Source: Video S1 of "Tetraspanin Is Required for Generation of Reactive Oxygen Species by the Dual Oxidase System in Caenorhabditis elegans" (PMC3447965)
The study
The authors use C. elegans genetics and proteins expressed in mammalian cells to ask what the tetraspanin TSP-15, a four-pass membrane protein, does in forming the cuticle (the collagen exoskeleton made by the underlying hypodermis), and how it relates to the dual oxidase BLI-3 and its partner DOXA-1.

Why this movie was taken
It is part of the description of tsp-15 deletion mutants. It is a confocal time-lapse of embryos from strain OB129: the deletion allele tsp-15(ok854) plus an extrachromosomal array carrying tagged tsp-15 under its own promoter. The array also carries sur-5::gfp, a nuclear GFP marker (green), overlaid on a grey transmitted-light image. Green nuclei mark embryos that have the array, tsp-15(+); embryos without GFP have spontaneously lost it, tsp-15(0). GFP reports the array, not the TSP-15 protein. There is one field with two pairs; in the first frame the upper embryo of each pair is GFP-positive and the lower is GFP-negative. It has 64 frames; frame interval, total duration and scale are not stated.

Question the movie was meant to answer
How do embryos without tsp-15 develop over time compared with neighbours that carry it, and do the two differ in shape or movement at any stage?

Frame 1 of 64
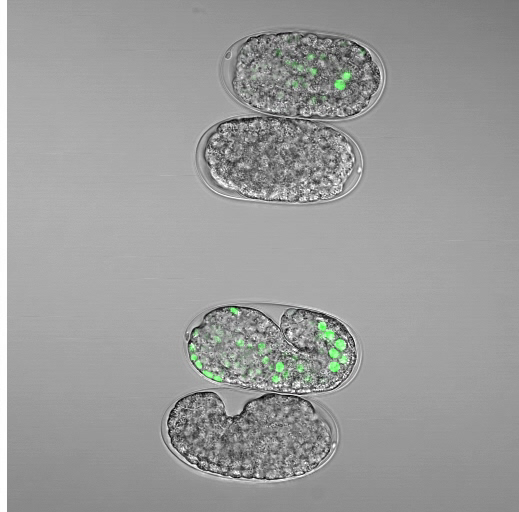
Each eggshell holds an embryo whose hypodermis, a single epithelial sheet, must enclose the body, squeeze it into a worm and secrete its collagen cuticle. From other work, hypodermal actomyosin drives early elongation, and body-wall muscle and a thin pre-cuticle sheath are needed beyond about two-fold (PMC5769628). Collagens are already secreted before 1.5-fold but are built into a matrix only from about three-fold (PMC10538796). BLI-3, matured with DOXA-1, makes hydrogen peroxide used to crosslink cuticle collagens through their tyrosines; whether TSP-15 supports this is the wider question. Comparing array-bearing siblings with those that lost the array tests when its absence matters.

None of the four should yet have an assembled cuticle. The upper pair are still ovoid masses of rounded cells, before elongation. In the lower pair the hypodermis has begun reshaping the body: the tsp-15(0) embryo has the ventral indentation of the comma stage, while its tsp-15(+) neighbour is near 1.5-fold, its tail tucked beneath the body. That gap may simply reflect different ages, so stages must be matched. SUR-5::GFP marks array-bearing nuclei; the large ones in the posterior are probably intestinal, and the flattened superficial row probably hypodermal. The tsp-15(0) embryos show no gross defect, as expected if TSP-15 acts later.

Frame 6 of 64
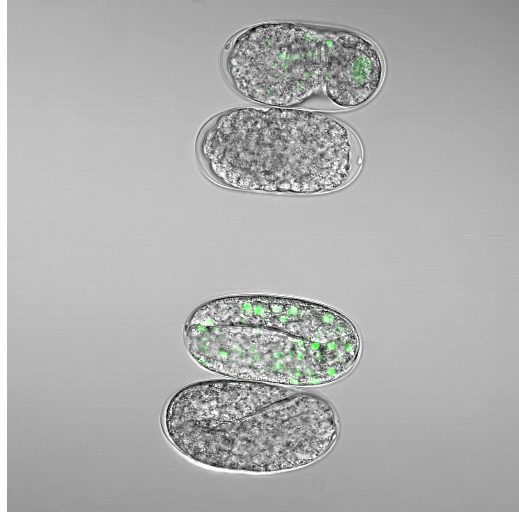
The hypodermis is elongating the lower pair whether or not TSP-15 is present, which fits an actomyosin-driven phase that does not depend on cuticle. The tsp-15(0) embryo goes from comma to beyond 1.5-fold, its tail extending along the ventral side over most of the eggshell. Its tsp-15(+) neighbour keeps its lead, its tail reaching the head end at about two-fold. Both bodies stay smooth as they narrow, so the mutant epithelium is transmitting tension without visible rupture or bulging.

The SUR-5::GFP nuclei shift abruptly in the tsp-15(+) embryo late in this interval. Rolling or early muscle twitching could explain this, but the frames are too widely spaced to resolve a twitch.

In the upper pair, the tsp-15(+) embryo loses its bumpy outline and folds sharply between head and tail, probably as the hypodermis finishes enclosing it. Its tsp-15(0) partner becomes somewhat smoother but does not indent. Being slightly younger or differently oriented would explain that, since the lower mutant passed this stage normally.

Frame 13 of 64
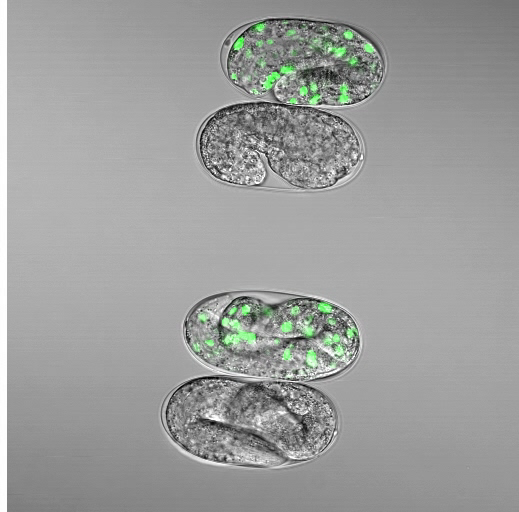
Body-wall muscle is now probably driving movement in both lower embryos, and the hypodermis keeps lengthening them. The tsp-15(+) embryo changes its folds in nearly every frame and narrows further. Its tsp-15(0) neighbour holds a stable fold at about two-fold, then starts twisting and rolling, changing posture from frame to frame, and ends as a thinner body with overlapping folds, beyond two-fold. In other work, embryos lacking muscle function arrest near two-fold, so this mutant probably has working muscle coupled to its hypodermis. Its shape shows no clear defect, which fits TSP-15 being needed later, perhaps once cuticle is made.

In the upper pair, the tsp-15(+) embryo elongates from comma to about two-fold, then shifts posture, while more nuclei show bright SUR-5::GFP, probably as array expression rises. The tsp-15(0) partner stays ovoid, then abruptly indents to comma and begins extending its tail. That supports a lag in age over a block in morphogenesis.

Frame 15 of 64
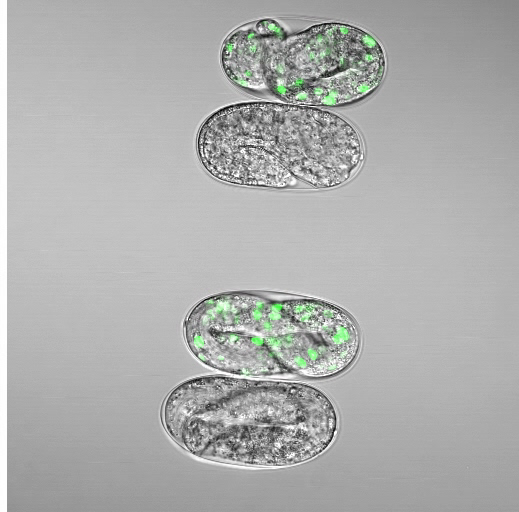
Body-wall muscle is now probably moving three of the four embryos, and lacking TSP-15 has not stopped the lower mutant. That tsp-15(0) embryo takes a new folded posture in each frame, much as its tsp-15(+) neighbour does, and its body outline stays smooth and unbroken. The SUR-5::GFP nuclei of the neighbour are rearranged each time, as expected if the whole body rolls, carrying different tissue into focus; they are not migrating cell by cell.

In the upper pair, the tsp-15(+) embryo turns sharply, so that one body segment crosses another and a small rounded tip, probably the tail, projects beside the opposite fold. Its tsp-15(0) partner shows no such rolling. Its tail instead advances steadily beneath the body, from comma to about 1.5-fold, which looks like hypodermal contraction before muscle becomes active. The contrast within this pair still fits an age difference, because the older mutant already moves.

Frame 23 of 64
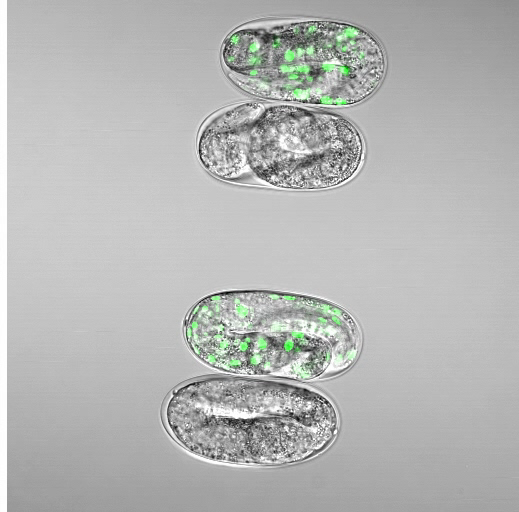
The younger tsp-15(0) embryo now passes from hypodermis-driven elongation to movement, so its late start was probably a lag in age. Its tail first advances beneath the body to about two-fold. The whole embryo then changes posture in successive frames and ends sharply twisted, one segment crossing behind another, as its tsp-15(+) partner did earlier. Body-wall muscle has probably become active, so both mutants reach this stage without TSP-15.

The older pair begins to differ. The tsp-15(+) embryo keeps refolding and thinning, and its SUR-5::GFP nuclei are rearranged each time. The tsp-15(0) embryo twists at first, then keeps nearly the same fold, with a persistent cleft between two broad body segments. Its muscle may be contracting less, or its movements may not be changing the fold or may fall between frames. Its outline remains intact, and visible segment width alone cannot show that elongation has stopped, because other folds may lie out of focus. Whether this quiet spell lasts is what matters next.

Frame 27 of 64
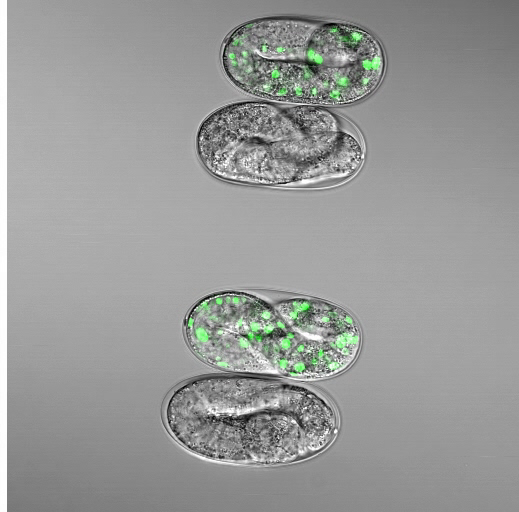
The older tsp-15(0) embryo's quiet spell is lasting, so it now truly departs from its neighbour. The cleft between its two broad body segments stays in place, merely curving as a rounded segment slowly emerges beneath it. The tsp-15(+) neighbour takes a new fold every frame, its SUR-5::GFP nuclei reshuffling and its narrower segments crossing.

The younger tsp-15(0) embryo rolls and refolds in every frame, as vigorously as its tsp-15(+) partner. Losing TSP-15 therefore does not prevent muscle from starting or from bending the body. The older mutant moved earlier too, so it has probably lost effective movement, through weaker contraction, failing muscle-to-hypodermis attachment or a body too deformed to refold. Which of these came first cannot be read here.

Its broad segments suggest that elongation has stalled or partly reversed, though hidden folds remain possible. A weak early cuticle could contribute, but no cuticle is resolved. If the defect depends on stage, the younger mutant should quieten later; if not, this may be one sick embryo.

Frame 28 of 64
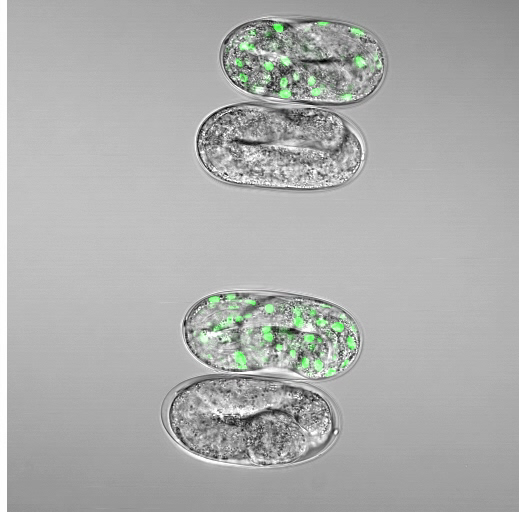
The older tsp-15(0) embryo has still not refolded and may now be starting to retract. Its cleft and broad segments stay almost where they were, and the rounded segment beneath the cleft stands out more clearly. Both ends of the body move off the eggshell by no more than about 1% of its length, and a narrow space at one end was already there when the movie began. Hypodermal tension that is no longer balanced by a supporting body surface could pull the embryo shorter. Loss of fluid from its tissues or a slight roll could also widen the gap, so a step this small needs to persist to count. The body outline is unbroken, so there is no sign of rupture.

Its tsp-15(+) neighbour rearranges completely, its SUR-5::GFP nuclei settling along several slender, overlapping body segments. Both younger embryos refold too: the tsp-15(0) one goes from a twist to a simple fold along a long, straight cleft, filling its eggshell. Its muscle therefore still moves the whole body without TSP-15, leaving the stage-dependence test open.

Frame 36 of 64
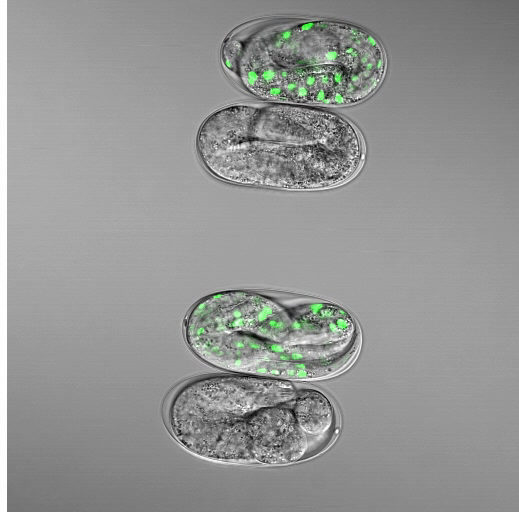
The older tsp-15(0) embryo remains without effective body movement, yet its head region seems to be forming. Its cleft and broad segments stay in place throughout. From about two-thirds of the way through the interval a rounded lobe takes shape at one end of the body, and it stands out sharply in the last view. Beside it, the neighbouring segment ends in a blunt tip with fine lengthwise lines, probably the mouth cavity and front of the pharynx. The lobe is then probably another part of the body, such as the tail or a bend, coming into focus; a hypodermal bulge where a weak early cuticle cannot resist internal pressure is the alternative. The spaces between body and eggshell persist, though they are small, and no rupture is visible.

The younger tsp-15(0) embryo still twists and refolds vigorously, then shows nearly the same fold in the last two views. That may be the first sign of quietening, but one similar pair is too little to judge. Both tsp-15(+) embryos keep refolding, and the older one's slender crossing segments indicate continued elongation. The mutants' segments stay broader, though the younger pair's age difference still limits that comparison.

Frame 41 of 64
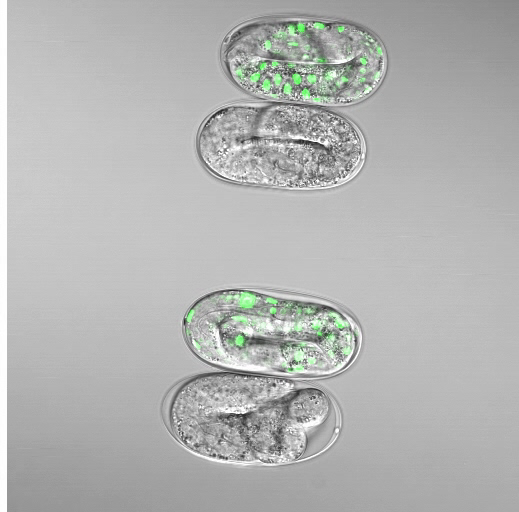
The younger tsp-15(0) embryo has now stopped refolding too, as predicted if the defect depends on stage. Its long cleft and crossing furrow stay in place throughout, whereas its tsp-15(+) partner takes a new posture every frame. It reached 1.5-fold about ten frames after the older mutant and took up its final fold about fifteen frames after it, so the delays are broadly similar and one sick embryo is a less likely explanation. Muscle started normally in both mutants, so contraction, its coupling to the hypodermis or the body's ability to bend probably fails later.

The older mutant keeps its main fold, but a small three-pronged figure is now distinct in one segment. This is probably the grinder in the terminal bulb of the pharynx, which in other work is built from pharyngeal cuticle late in embryogenesis (PMC4232772). If so, internal organs keep differentiating after the body stops refolding. Its rounded end lobe flattens against its neighbour, then rounds up again as the gap to the eggshell widens. That reversal fits a body part shifting slowly better than a growing bulge, with retraction still possible. No rupture is visible.

The older tsp-15(+) embryo stays slender and mobile. A cuticle fault fits this divergence, but body cuticle is not resolved here.

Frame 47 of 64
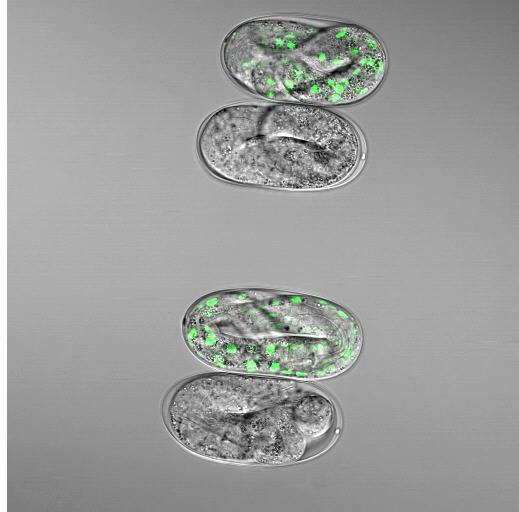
The younger tsp-15(0) embryo is now repeating the older mutant's course, which strengthens the case for a stage-dependent defect. Its crossing furrow and broad segments hold their places while its cleft slowly arches, and from about the middle of the interval one end of its body stays drawn away from the eggshell, more clearly than the older mutant's ends did. Slight retraction or fluid loss could cause this, but its surface is unbroken.

The older mutant is not fully paralysed, and its pharynx now looks well formed. Thin lengthwise lines, probably the pharyngeal lumen, run from the bend at one pole to the three-pronged grinder, and granular tissue just beyond is probably intestine. TSP-15 is therefore not needed for this internal anatomy to appear. Its main fold is fixed, yet its rounded end lobe flattens, rounds up and shifts repeatedly, although a focus change may contribute. Residual muscle contraction probably moves this part but fails to refold the trunk.

Both tsp-15(+) embryos refold in every frame, and the older one's long, narrow segments lie side by side. A hypodermis or early cuticle that cannot maintain body shape or transmit muscle force would fit, but neither is tested directly here.

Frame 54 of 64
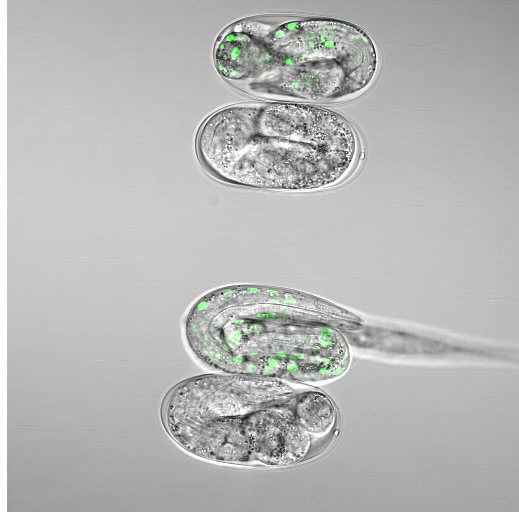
The older tsp-15(+) embryo has probably begun hatching, so its body is now long, strong and mobile enough to leave the eggshell. It refolds at first, then holds one long fold for about two frames. Between the last two views, a tapered part of the body appears outside through a narrow opening, while SUR-5::GFP nuclei mark the folded remainder. The blurred outer end narrows like a tail, but which end is leaving is uncertain. In wild type, hatching follows enzymatic weakening of the shell and completion of the first cuticle.

The older tsp-15(0) embryo started only slightly behind, yet it remains in its old fold, its end lobe rounding and flattening without refolding the trunk. The younger mutant is also fixed: its arched cleft merely straightens and its segments look more rounded, while its tsp-15(+) partner refolds vigorously. Both mutants therefore keep short, broad-looking bodies. Failure to maintain elongation through a faulty hypodermis or cuticle fits, but does not exclude weak muscle. Neither mutant has visibly ruptured.

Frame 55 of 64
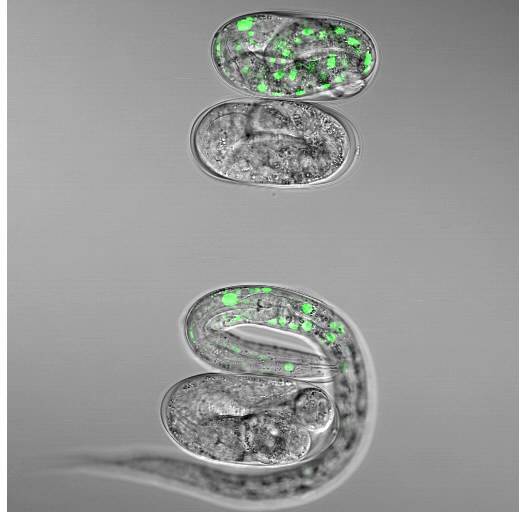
The older tsp-15(+) animal is pushing itself out of its eggshell, so with TSP-15 present the hypodermis and cuticle now maintain a long, slender body that muscle can bend without it losing its shape. Most of the trunk has emerged within one frame and curves around its mutant neighbour's shell, ending in a fine tail. A single anterior bend remains inside: the pharynx and its terminal bulb lead into large SUR-5::GFP nuclei, probably intestinal, along the segment leaving the shell. Parallel lines at the retained tip are probably the mouth cavity. This settles the earlier question: the tail left first, and the head is still inside.

The older tsp-15(0) embryo keeps its fixed fold and rounded end lobe despite only a small initial age difference. The younger mutant's cleft bows slightly again while its tsp-15(+) partner refolds completely. The failure therefore persists in both mutants, but whether cuticle, hypodermis or muscle fails first remains unresolved.

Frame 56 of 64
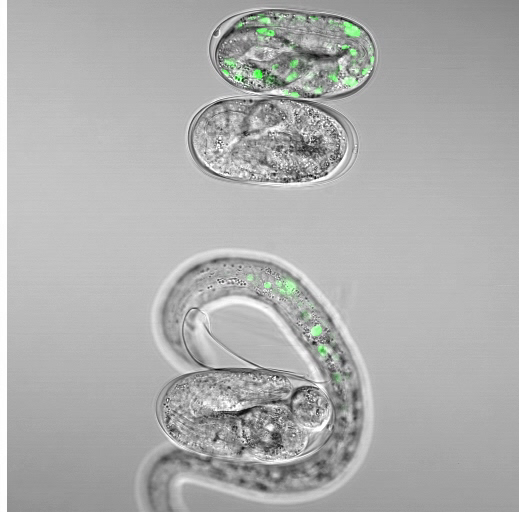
The older tsp-15(+) animal has now pulled its trunk and most or all of its head region out of the eggshell, so hatching is complete or nearly so. The shell it left is an empty, crumpled envelope, which fits an elastic wall that collapses once the body no longer fills it. The free larva keeps a long, even cylinder without the shell's support and already bends in two directions, with its tail end swinging out of view. Its hypodermis and first cuticle are therefore probably strong enough to hold internal pressure while body-wall muscle bends them. SUR-5::GFP nuclei along the granular midbody are probably intestinal. The head tip is blurred beside the mutant's shell, so its final release is not seen directly.

The older tsp-15(0) embryo keeps its fold and rounded end lobe. The younger mutant's cleft tilts slightly without refolding, while its tsp-15(+) partner rearranges completely. The mutants thus remain in shape and movement far behind, but not ruptured.

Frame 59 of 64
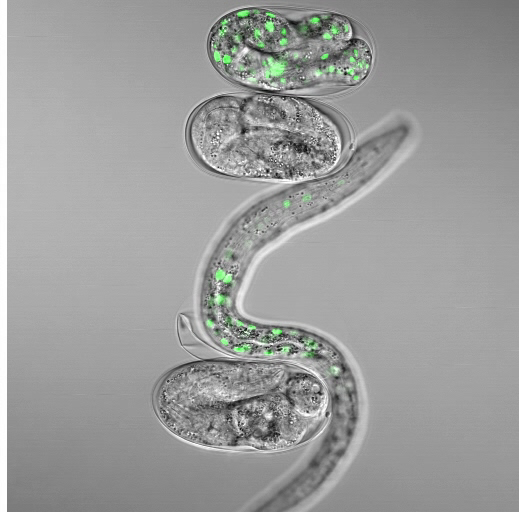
The hatched tsp-15(+) larva is now bending freely without its shell, and its body keeps its shape. It goes from an open curve to a self-crossing loop, then springs out into an S within single frames, with no lasting kink or bulge. Body-wall muscle must be pulling against a pressurised body whose hypodermis and cuticle can bend and recover. The loop shows both the fine tail and the head free, which confirms that hatching is complete. In midbody, paired SUR-5::GFP nuclei flank a wavy lumen through granular tissue, so these are very probably intestinal.

The older tsp-15(0) embryo keeps its trunk fold, and only its end lobe changes shape, so residual muscle activity probably still fails to move the whole body. The younger mutant's cleft flattens and its crossing furrow shifts slightly. The larva lies against its shell in all three frames, so pressure from outside can explain this, and it is weak evidence for movement of its own. Its tsp-15(+) partner still refolds vigorously every frame but has not hatched.

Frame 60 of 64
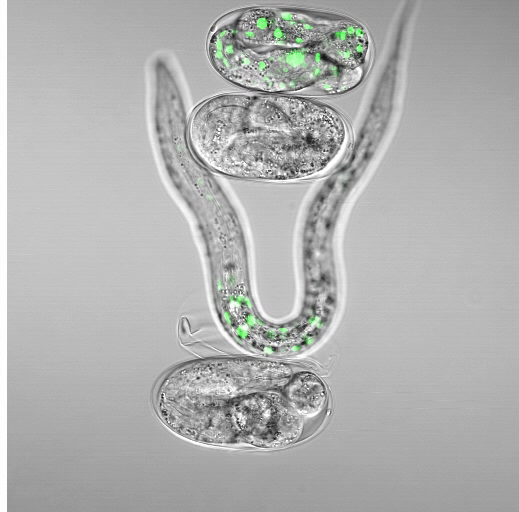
The hatched tsp-15(+) larva re-bends its whole trunk within one frame, so its muscle, hypodermis and cuticle keep working together as a flexible, pressurised tube. The S becomes a deep U, with the head swung to the opposite side of the younger mutant's shell and the thin tail extending past the other side. The tightest part of the bend lies in the intestinal region, where the SUR-5::GFP nuclei cluster, yet the body wall curves there without a kink or bulge. The dark spot just ahead of these nuclei is probably the pharyngeal grinder.

The younger tsp-15(0) embryo keeps its cleft and crossing furrow, but its ends press closer to the shell, and one segment shows a slanting line much as it did when the larva first pressed on the shell. Squeezing by the larva, now on both sides, is therefore a likelier cause than contraction. The older mutant's end lobe rounds up and separates more from its fixed trunk, again suggesting residual movement. The unhatched tsp-15(+) embryo refolds completely, so the contrast in body movement persists.

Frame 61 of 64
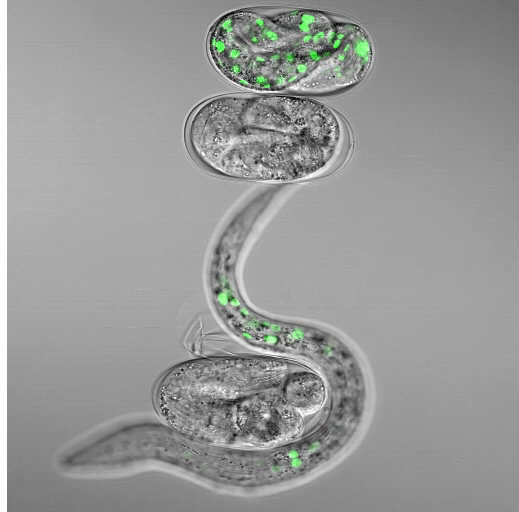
The hatched tsp-15(+) larva again reverses its curvature within one frame. Its deep U becomes an S that wraps smoothly around the older mutant's shell without kinking, so its body wall and muscle continue to work together. The paler end now beyond that shell is probably the head, because the first bright SUR-5::GFP nuclei lie about as far behind it as the anterior intestinal cluster did before. The narrowing other end disappears at the younger mutant's shell.

With the larva no longer gripping both its ends, the younger tsp-15(0) embryo shortens by roughly 4% inside a shell whose length barely changes, and gaps reopen at both poles. That favours squeezing over active elongation as the reason its ends met the shell, though weak contraction or a focus change could still contribute. Its cleft sharpens, but the cleft and crossing furrow stay in place. The older mutant also keeps its trunk fold, with its end lobe only settling slightly against it. The unhatched tsp-15(+) embryo refolds completely, so being confined in a shell does not by itself explain the mutants' lack of refolding.

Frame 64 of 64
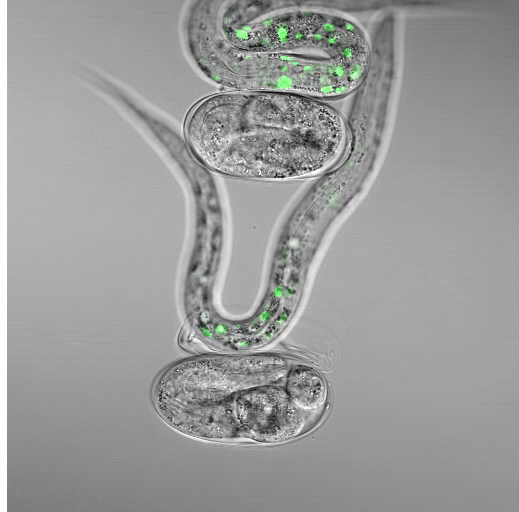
The second tsp-15(+) animal is now probably hatching too, about ten frames after the first, as expected from its later start. It is still refolding inside its shell one frame before the end. Its body then extends well beyond the shell's former outline, with an open space between two even, slender folds full of SUR-5::GFP nuclei. A thin process at the edge of the field is probably its tail, since the first larva's tail lies elsewhere. Full release is not visible.

The first larva whips through opposite curves and ends in a deep U without kinking. The younger tsp-15(0) embryo's polar gap narrows when the larva presses on both sides and reopens when it does not, which supports passive squeezing. Its cleft stays fixed, and the older mutant moves only its end lobe.

Both mutants therefore elongated and moved at first, then stayed broad, nearly immobile and unhatched, without visible rupture, although the older one probably formed a pharynx with a grinder. A failing cuticle fits this late onset: in other work, bli-4 null embryos elongate, then retract near the time cuticle replaces the pre-cuticle (PMC10538796). But only two mutants were followed, and neither cuticle nor muscle force was measured.

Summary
The hypodermis elongates the embryo, body-wall muscle then moves it, and cuticle normally helps hold its final shape. Frame interval is not stated, so times are frame numbers. All four embryos passed comma and elongated to at least about two-fold: the lower pair and the upper tsp-15(+) embryo by about frame 13, and its slower tsp-15(0) partner by about frame 17. Both mutants then twisted and rolled, so muscle probably became active without TSP-15.

The older mutant took up its final fold at about frame 20 and was almost fixed from frame 24; the younger did so at about frames 35-37. Both stayed broad, while tsp-15(+) embryos kept refolding and thinning. The older mutant still probably formed a pharynx with a grinder (clear by frames 40-54). The older tsp-15(+) animal hatched tail first over frames 54-56 and bent freely without kinking. The younger was probably hatching at frame 64. Neither mutant hatched or visibly ruptured. Weak cuticle, hypodermis or muscle attachment could explain this, but none was tested directly.

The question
The movie answers this partly. It clearly shows that these tsp-15(0) embryos pass through comma and two-fold and begin moving, then diverge in movement and shape. Refolding is lost in one mutant from about frame 20 and in the other from about frame 35. Frames 54-64 show them short-looking, nearly immobile and unhatched beside slender, mobile tsp-15(+) animals. The closely age-matched lower pair makes delay an unlikely cause, the probable pharynx argues against a general halt in development, and the younger mutant repeats the course. True retraction remains uncertain, because single planes hide folds. Only two mutants were followed, early maternal TSP-15 cannot be excluded, and the cause, cuticle or otherwise, is not shown.

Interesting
1. The older mutant keeps building internal anatomy after its trunk is fixed: lines like a mouth cavity (frame 36 on), then a three-pronged grinder with a lumen (frames 40-54). Grinder and mouth lining are pharyngeal cuticle made late in embryogenesis (PMC4232772), so loss of TSP-15 may spare this cuticle while the body surface fails. Fairly sure of the pharynx, less of the inference. Its end lobe also keeps changing shape, so some muscle may still contract. Test with pharyngeal and body-cuticle reporters and muscle calcium imaging.

2. One end of the younger mutant draws clearly away from its shell from about frame 44; the older mutant's ends move off only about 1% of shell length at frame 28, with a larger, variable gap beside its end lobe later. This could be retraction or fluid loss. Test by measuring body length and volume in three dimensions with a junction marker, and barrier function with a dye.

3. Each mutant takes up its final fold about 16-21 frames after 1.5-fold, roughly a third of the way to hatching in its sibling (about 54 frames). In other work, collagens enter the matrix about two hours after 1.5-fold, and bli-4 null embryos elongate, then retract near the switch to cuticle (PMC10538796). That step may first require TSP-15. Suggestive, with only two embryos. Test by aligning many embryos with collagen reporters, and by filming bli-3 and doxa-1 mutants and hypodermis- or muscle-specific tsp-15 rescue.

